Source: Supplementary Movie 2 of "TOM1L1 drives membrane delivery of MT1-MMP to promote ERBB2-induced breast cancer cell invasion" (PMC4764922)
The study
The authors change TOM1L1 levels in ERBB2-overexpressing cells and test what this does to invasion, matrix degradation and the trafficking of MT1-MMP, a membrane-bound protease that cuts extracellular matrix.

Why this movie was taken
To follow MT1-MMP exocytosis in living SKBR3 cells, a human breast cancer line with high ERBB2 and no TOM1L1 of its own. Left panel: cell infected with empty retrovirus (mock). Right panel: cell infected with retrovirus coding TOM1L1. Both express MT1-MMP tagged with pHluorin, a pH-sensitive probe that gets brighter on exocytosis and exposure to the extracellular pH. The label is green but the signal is shown in grey. Cells were plated on gelatin-coated glass for 3 h and imaged by TIRF, which shows only the part of the cell close to the glass. The file has 39 frames; the printed clock runs from 00:00 to 38:00, read here as seconds (about 1 s per frame). The clock unit is printed as "s-1". Scale bar 5 µm.

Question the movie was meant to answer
Does the pHluorin-MT1-MMP signal near the glass, and how it changes over time, differ between mock and TOM1L1-expressing cells?

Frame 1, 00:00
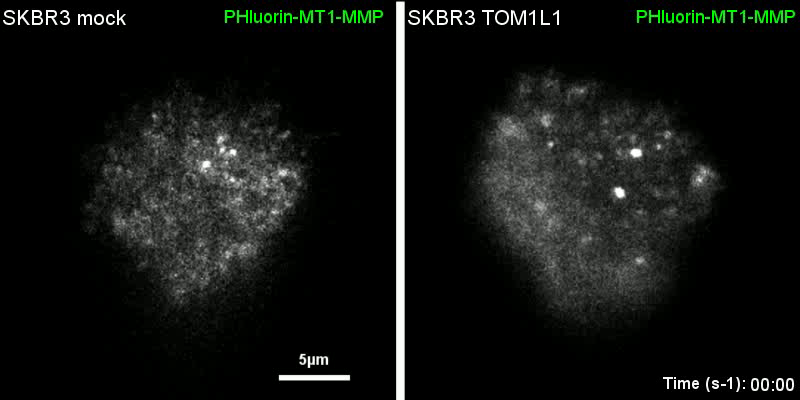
MT1-MMP is a transmembrane protease that reaches the cell surface partly by recycling from endosomes. In other invasive breast cancer cells, late endosomes deliver it by fusing with the plasma membrane where the cell contacts matrix, and there it cuts collagen and gelatin. Its pHluorin tag presumably faces the endosome lumen, where acid dims it, so fusion should show as sudden brightening at a spot, followed by spreading or loss as the protease diffuses away or is re-internalised. TOM1L1 is a trafficking adaptor of the endosomal system that binds ubiquitin and clathrin. SKBR3 cells lack it, so the comparison asks whether restoring it drives more MT1-MMP to the surface on gelatin.

At the start, both cells already have MT1-MMP at their ventral side. The mock cell carries a grainy, dim signal across its footprint, probably surface protease, with a small cluster of brighter puncta off-centre. The TOM1L1 cell shows two much more intense puncta under its central region, several weaker ones, a bright patch at one edge and a smoother haze along the opposite flank. These puncta could be fresh fusion sites, stable surface clusters or incompletely quenched endosomes; one frame cannot separate these. Nor can one cell per condition exclude differences in reporter expression or adhesion.

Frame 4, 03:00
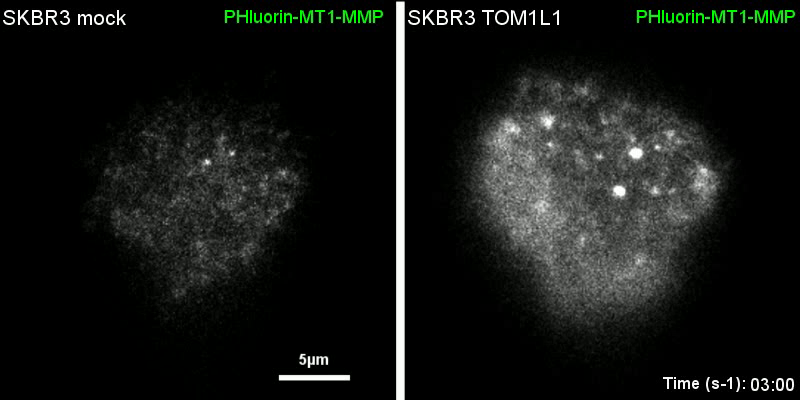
The two cells diverge over these three seconds, but little of the change looks like discrete fusion. In the TOM1L1 cell, MT1-MMP stays concentrated in the same two intense puncta, with no visible spreading, although both are saturated and modest fading would be hidden. This makes them unlikely to be fresh full-fusion events and favours stable surface clusters or docked, incompletely acidified endosomes. A weaker punctum about 2.5 µm to the side of the lower one sharpens by 01:00 and persists, so it could be a small delivery or a vesicle settling closer to the glass.

The haze under this cell dips at 02:00, then rises across nearly the whole footprint within a second. Many simultaneous fusions would be an unusual explanation; a shift in focus, illumination or display scaling is more likely.

The mock cell's ventral signal instead falls steadily, by roughly a sixth to a fifth each second, and its central cluster shrinks to two puncta by 02:00. The even, broad decline suggests bleaching of surface pHluorin without comparable replenishment; the lost puncta may have dispersed, been internalised and re-acidified, or moved away from the glass.

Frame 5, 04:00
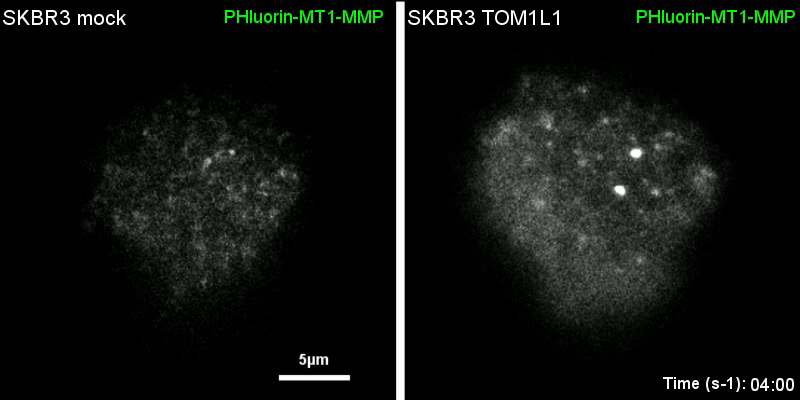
The TOM1L1 cell loses the extra haze across nearly its whole footprint within one second, which argues against the earlier rise being a wave of MT1-MMP exocytosis. Protease newly inserted in the membrane would have to be re-internalised or diffuse away, and endocytosis usually takes tens of seconds. A shift in focus, illumination or display scaling fits this rise and fall better.

The two intense MT1-MMP puncta stay in place, so the protease remains held in compact structures, either surface clusters or poorly acidified endosomes near the glass. The lower one looks slightly more elongated, too small a change to call fusion or tubulation. The weaker punctum beside the lower one persists, while several others dim along with the haze.

The mock cell changes little: its two puncta remain, now with faint signal between them, and no clear fusion flash appears.

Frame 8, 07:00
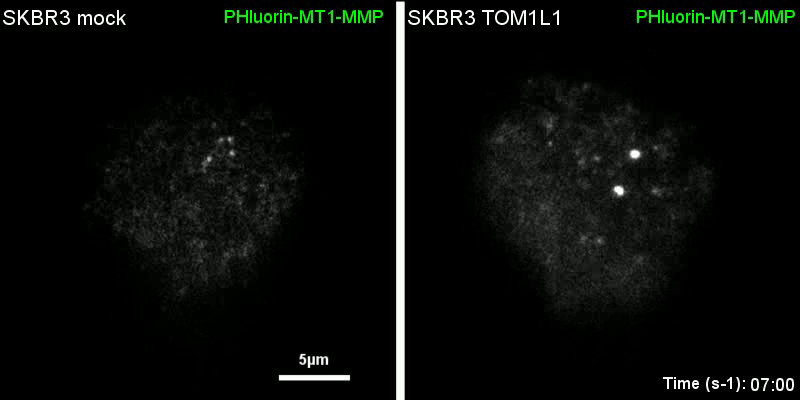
Both cells lose diffuse ventral MT1-MMP signal, while a few spots change against that fall. In the TOM1L1 cell, the haze, the edge patch and many weak puncta dim together, mostly after 05:00. Such a shared loss over two seconds is faster than endocytosis usually clears a surface protein, so bleaching or a shift in focus or display is more likely. The two intense puncta hold their place, still saturated, so the protease stays confined there. By 07:00 a small punctum appears beside a fainter one in the central-lower region. Because it brightens as its surroundings darken, it could be a small exocytic delivery or a vesicle nearing the glass; one frame cannot tell.

The mock cell's cluster regrows: a punctum appears at 05:00 just beyond the existing pair and persists, and by 07:00 the spots form a small arc. This probably reflects endosomes moving into TIRF range, though delivery is possible. It weakens my earlier idea that the lost puncta had dispersed, and shows that local MT1-MMP dynamics do not require TOM1L1.

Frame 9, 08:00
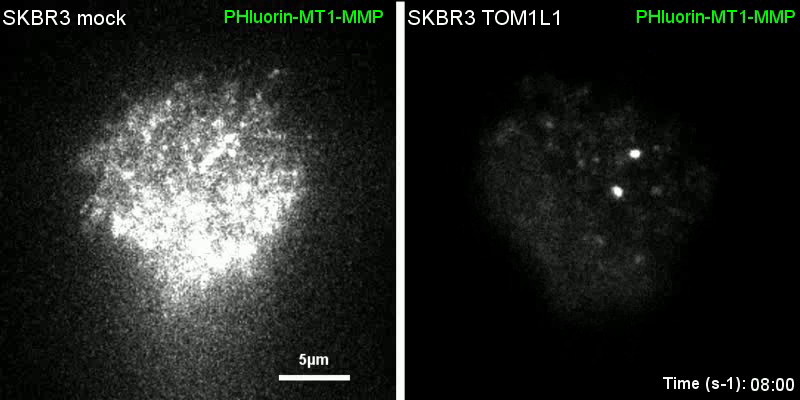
The mock cell almost certainly did not export a wave of MT1-MMP in this second. Its whole footprint jumps to near saturation, but the cell-free glass around it brightens and turns grainy too, and no exocytic event would do that. A change in display scaling or camera gain is the likely cause. The arc of puncta keeps its place within the glare, so those MT1-MMP structures persist. The stretched signal also shows that this cell, without TOM1L1, holds MT1-MMP across its ventral side, apparently more densely in its lower half, though uneven adhesion or illumination could contribute. Such unstable scaling weakens my earlier reading of this cell's decline as bleaching, and brightness cannot be compared between the two cells here.

The TOM1L1 cell keeps its two intense puncta while its haze dims slightly further. The central-lower pair fades, arguing against a lasting deposit. A faint punctum near the lower margin, in place since 00:00, stands out a little more against the haze; this is a long-lived structure shifting slightly in brightness, probably by small axial movement, rather than a new delivery.

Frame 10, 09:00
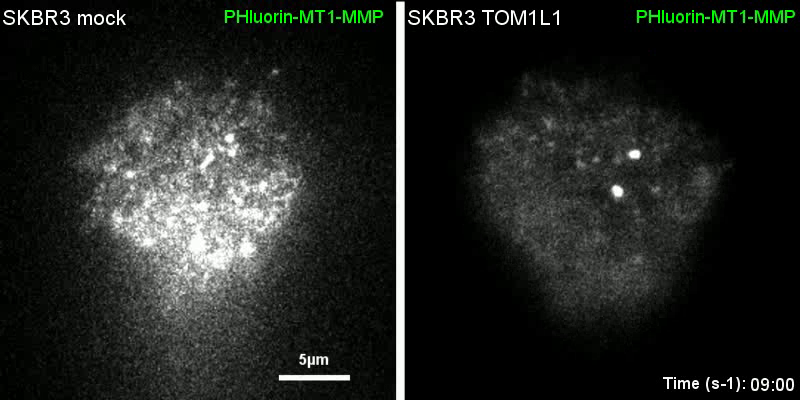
MT1-MMP in the mock cell is held in discrete structures that become clearer as the glare fades. Its footprint loses about a quarter of its signal, not far from the loss per second seen before the jump, and the surrounding glow falls with it. Continued bleaching of the probe therefore fits better than protease uptake within a second, and the rescaling need not have relaxed. The arc resolves into a short rod about 1 µm long and neighbouring puncta. The rod may be a tubular endosome near the glass, or adjacent vesicles blurred together. Bright patches near the lower margin stay in place, so the denser MT1-MMP there includes real local clusters, perhaps surface protease at closer contacts.

The TOM1L1 cell's haze rises smoothly across nearly the whole footprint, repeating the earlier reversible rise, without new bright puncta or spreading from the two intense ones. This again favours a focus, illumination or scaling change over widespread exocytosis. Both intense puncta persist, still retaining protease. The faint punctum near the lower margin keeps its place and its height above the haze, so its protease is neither lost nor added to.

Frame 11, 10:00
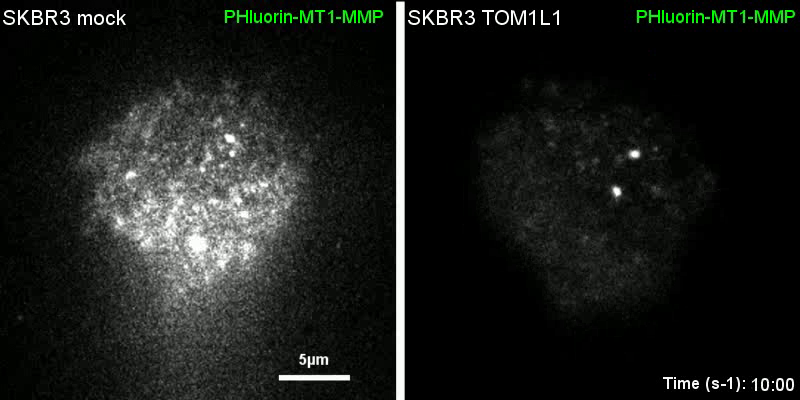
The mock cell's rod of MT1-MMP comes apart. Within a second the continuous rod is replaced by two weak spots, one near each of its former ends, while the two puncta beside it stay in place. This fits a tubule breaking up, or two vesicles whose blurred images had joined, both dimming as they move slightly away from the glass, better than a fixed surface cluster. Release by fusion is not excluded, but no brightening or spreading marks it. The punctum toward the left edge and the largest patch near the lower margin persist, while neighbouring patches weaken along with the general dimming.

The TOM1L1 cell again loses its haze across the whole footprint within a second, so that rise was not lasting protease delivery. Its two intense puncta look smaller, probably because less of each saturates, but they stay compact and in place. A faint punctum beside the upper one becomes visible again as the haze clears; it has held that place since 00:00, so it is an established MT1-MMP structure and not a new arrival.

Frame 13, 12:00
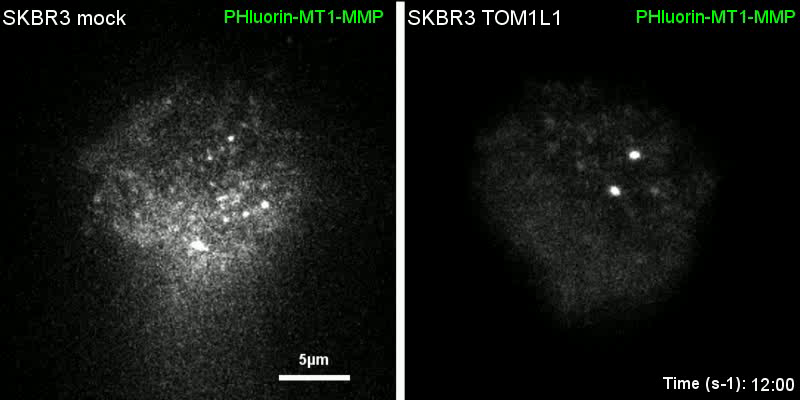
The mock cell turns over its MT1-MMP puncta within seconds even without TOM1L1. While its ventral haze falls steadily, together with the surrounding glow, a compact punctum appears on the right side at 12:00 where none stood out before. Two neighbours beside it sharpen from faint spots already present. The new one is a candidate exocytic event, since it brightens against the fall, but an endosome entering the TIRF zone would look the same until it spreads or fades.

Elsewhere, the upper remnant of the rod brightens again at 11:00 and is still there at 12:00, so part of that structure had only dimmed and not fused away. The left-edge punctum fades at 11:00 and leaves only a faint trace at 12:00, and the lower of the central pair nearly disappears. The patch near the lower margin shrinks to an elongated core, probably a dense local cluster.

The TOM1L1 cell keeps both intense puncta. The faint punctum beside the upper one, visible since 00:00, is lost into the haze by 12:00, probably moving away from the glass or dimming.

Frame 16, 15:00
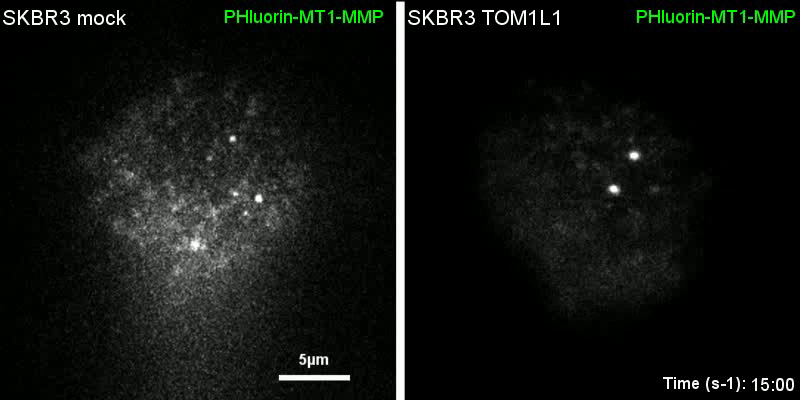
The mock cell moves MT1-MMP in a mobile carrier: the right-side punctum that appeared at 12:00 shifts about 0.4 µm by 13:00, then nearly stops, staying bright and compact through 15:00, while the upper punctum barely moves, so this is not whole-cell drift. That fits an incompletely acidified endosome travelling near the glass and then being tethered, and weakens my exocytosis reading at 12:00, since full fusion should have let the protease spread.

The left-edge punctum returns at 13:00 within about 0.2 µm of where it had faded, persists at 14:00 and blurs into a weaker patch by 15:00. Coming back to the same place suggests one held structure, an endosome or a surface cluster, dipping in and out of the TIRF zone rather than a new delivery that disperses. The carrier's neighbours on the right flicker in place, probably through the same kind of small axial movement, and the dense lower-margin cluster stays compact as the haze around it falls.

The TOM1L1 cell keeps MT1-MMP in both compact, almost immobile puncta; its haze drops at 14:00 and partly recovers, giving no evidence of net delivery.

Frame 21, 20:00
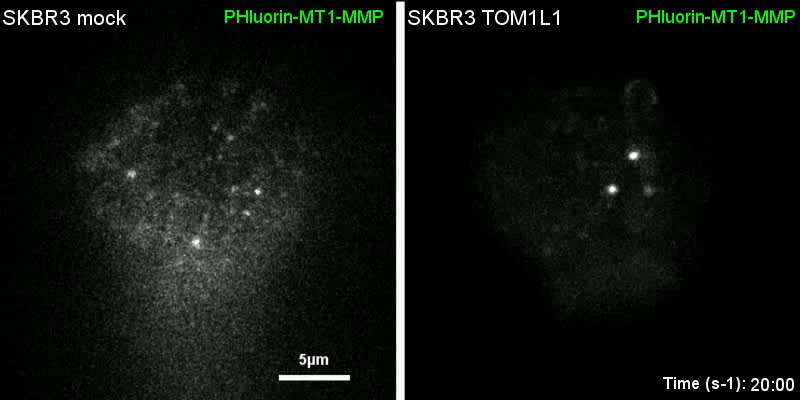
The TOM1L1 cell now reorganises MT1-MMP-bearing membrane at its upper margin. A small loop about 1 µm across emerges there at 17:00, widens at 18:00 and pushes outward beyond the former margin, brightens at 19:00 with the general haze, and outlasts that haze as a clearer ring about 2 µm across at 20:00. The hollow outline, growing over three seconds, resembles a bleb, ruffle or large vacuole meeting the glass more than one vesicle fusing, which should spread protease as a disc.

The weaker punctum that has sat beside the lower intense one since 01:00 starts to move, shifting about 0.5 µm toward it between 15:00 and 20:00, and strengthens from 19:00, with a faint arc reaching toward the upper intense punctum at 20:00. Because it is an old structure on the move, a mobile endosome, perhaps tubular, fits better than a new delivery. Both intense puncta remain compact.

In the mock cell, the left-edge punctum sharpens again in the same place at 16:00 and persists, which fits axial movement of a held structure. The right-side carrier creeps about 0.5 µm and dims late, while the lower-margin cluster stays compact.

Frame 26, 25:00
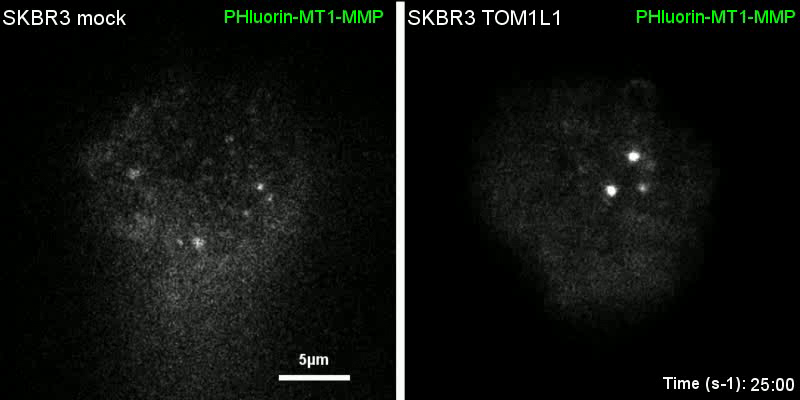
The TOM1L1 cell keeps a third MT1-MMP structure near the glass, and it now looks more like a mobile endosome than a fresh fusion site. This punctum persists for all five seconds without spreading, sharpens late and shifts about 0.4 µm toward the lower intense one, mostly at the end. A faint patch remains beside the upper punctum, but no continuous tubule joins them. The marginal ring breaks up by 22:00 and is only faintly visible at 25:00, so that membrane probably withdrew or lifted from the glass. The haze rises again across the footprint without new fusion spots.

The mock cell shows faster turnover: two small puncta appear centrally at 21:00 and are gone a second later, compatible with vesicles briefly visiting the TIRF zone or short fusions. Its left-edge and lower-margin clusters dim and loosen by 25:00, perhaps through dispersal, though a slight focus change could affect both. The right-side carrier persists, gaining a faint neighbour. Neither cell shows clear fusion.

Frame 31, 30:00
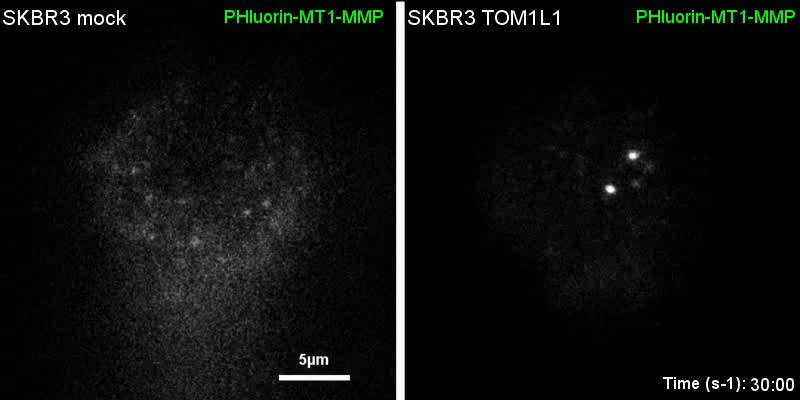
The TOM1L1 cell draws its third MT1-MMP structure partly away from the glass. This punctum loses more than half its contrast and blurs between 25:00 and 28:00 while moving about 0.6 µm toward the lower intense punctum, then stops and holds a steady, weaker level to 30:00. An endosome travelling slightly deeper, or re-acidifying, fits best; slow dispersal is less likely, since the loss halts and no flash came first. The two intense puncta stay compact and in place, so their protease is still retained. The marginal ring is essentially gone by 27:00, so that membrane contact was transient.

The mock cell's right-side carrier dims at 26:00, shifted about 0.4 µm, and is lost by 27:00, probably leaving the glass, so its tethering was temporary. A neighbour holds and sharpens by 29:00. The left-edge punctum re-brightens at 28:00–29:00 then fades, suggesting axial movement, while the lower-margin cluster weakens further. By 30:00 MT1-MMP lies mostly in a horseshoe around a dim centre, perhaps because the central membrane has lifted slightly.

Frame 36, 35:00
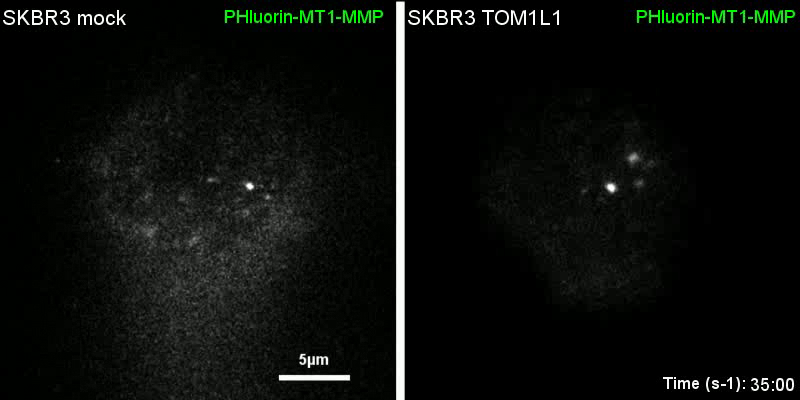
The mock cell, without TOM1L1, produces the clearest candidate MT1-MMP delivery so far. At 34:00 an intense punctum appears within a second in its right-central region, with no comparable rise in the surrounding haze. A spot that had brightened about 1.2 µm away at 33:00 is missing as it appears, so a carrier jumping that distance is possible, although a spot is back at the old site at 35:00. The punctum is still compact then, shifted about 0.3 µm, so an incompletely acidified carrier reaching the glass fits at least as well as full fusion, which should spread the protease. In other cells imaged at the same rate, however, dots of tagged MT1-MMP that come and go within a few frames are scored as exocytosis (PMC6599030), so fusion stays open. A small punctum at 31:00–32:00 lies about 2 µm outside the cell's original margin, so it is probably extracellular material and not a vesicle visit.

In the TOM1L1 cell, the upper intense punctum finally gives up signal: it dims and blurs at 34:00, when the haze almost vanishes too, but stays weak at 35:00, although the haze partly recovers and the lower punctum remains bright. The structure probably backed away from the glass, re-acidified or released protease; saturation could have hidden a flash. The third punctum persists. The footprint-wide haze rise at 32:00–33:00 reverses within a second, again not lasting delivery.

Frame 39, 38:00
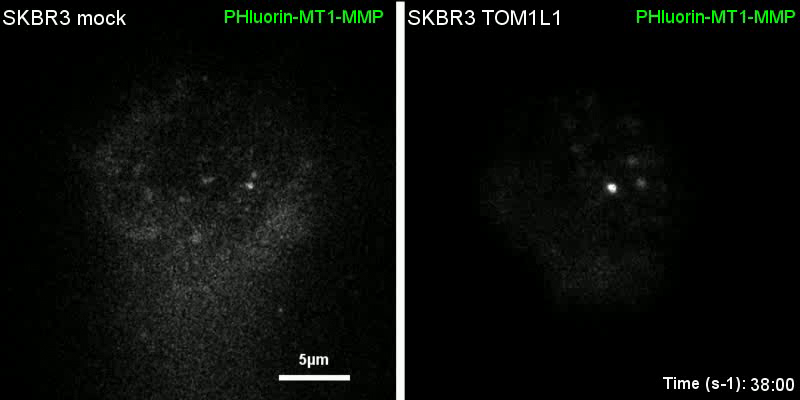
The mock cell brings a second MT1-MMP carrier to its newly arrived one. The intense punctum holds its place while a weaker spot closes in, from about 1.5 µm away at 35:00 to 1.0 µm at 36:00 and 0.5 µm at 37:00, where the two form a bright close pair. By 38:00 both have dimmed, and two small spots lie about 0.8 µm apart. Two endosomes meeting near the glass, perhaps to exchange membrane, fit this approach better than one dividing. Rapid fusion with the plasma membrane cannot be excluded at one frame per second, but no widening halo supports it. Another faint spot that emerged nearby at 34:00 also drifts slowly across the central region and persists.

The TOM1L1 cell's upper punctum keeps fading and does not recover when the haze returns at 38:00, so this loss is local. Gradual withdrawal, re-acidification or slow dispersal could cause it. The lower punctum stays bright and the third persists; faint patches emerge in the upper-central region, probably vesicles nearing the glass.

Overall, the TOM1L1 cell shows more intense, longer-lived MT1-MMP spots against its haze, while the mock cell's turn over faster. With no unambiguous fusion and one cell each, the movie alone does not establish increased exocytosis.

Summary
MT1-MMP recycles between endosomes and the plasma membrane. Its pHluorin tag should be dimmed in acidic endosomes and brighten on exocytosis, so full fusion should give a flash followed by spreading protease. Neither cell showed that full sequence.

The TOM1L1 cell kept two intense, compact puncta from 00:00. The lower lasted to 38:00, while the upper faded from 34:00. A third, weak beside the lower one from 01:00, moved about 1.5 µm in all, brightened from 19:00 to 25:00, then dimmed and persisted. A marginal ring grew from 17:00 to 20:00 and was gone by 27:00.

The mock cell, without TOM1L1, carried weaker, shorter-lived puncta. A rod broke up at 10:00, a mobile carrier was followed from 12:00 to about 26:00, and an intense punctum appeared at 34:00, was joined by a second at 37:00 and dimmed by 38:00. A left-edge spot dipped and returned at one site, as a held structure moving axially would. These fit poorly acidified endosomes near the glass at least as well as fusion.

The TOM1L1 cell's haze rises and falls across its footprint, and the mock panel jumps at 08:00, probably through focus, gain or display changes. The mock haze otherwise falls smoothly, as bleaching would give. Neither cell visibly accumulated surface protease.

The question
Partly. The signals differ: the TOM1L1 cell holds MT1-MMP in intense, persistent puncta (00:00, 07:00, 12:00, 25:00, one still intense at 38:00), while the mock cell's puncta are mostly weaker and more often move or disappear. The difference is in brightness and persistence, not in a visibly higher rate of delivery. Elsewhere, with the same probe and one frame per second, dots that appear and vanish within a few frames were scored as exocytosis (PMC6599030). By that looser rule the mock cell has candidates at 21:00 and 34:00 and the TOM1L1 cell a weak one at 07:00, and such spots are not more frequent in the TOM1L1 cell. Both intense TOM1L1 puncta were present from the start and would not count. Haze cannot be compared because the mock panel's background changes after 08:00. With one cell each and no clear fusion, the movie does not show that TOM1L1 increases exocytosis.

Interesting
First, the TOM1L1 cell's two intense puncta are not quite fixed. The lower creeps about 0.6 µm over the movie and the upper about 0.3 µm before it fades, in different directions, so whole-cell drift alone cannot explain it. They may be tethered endosomes or surface clusters held by actin or matrix contacts. I am fairly confident of the movement, not of their identity. Brief acid washes would quench surface pHluorin only; ammonium chloride would reveal acidic endosomes.

Second, the mock cell's visible carriers move, and two meet at 37:00, suggesting that some MT1-MMP endosomes are only mildly acidic and interact near the glass. Confidence is good for the approach and low for membrane exchange or pH. A second, pH-insensitive tag with endosome markers would test this. Faster imaging would help too: in the study's 3T3-neu movie, at about 0.1 s per frame, many bright spots switch on and off within a second, and this movie would miss or undersample them.

Third, the TOM1L1 cell's transient ring could be a bleb, ruffle or large vacuole. The ring and its outward growth are clear, its nature uncertain. Membrane and actin labels with three-dimensional imaging would distinguish these, and many cells would show whether TOM1L1 matters.

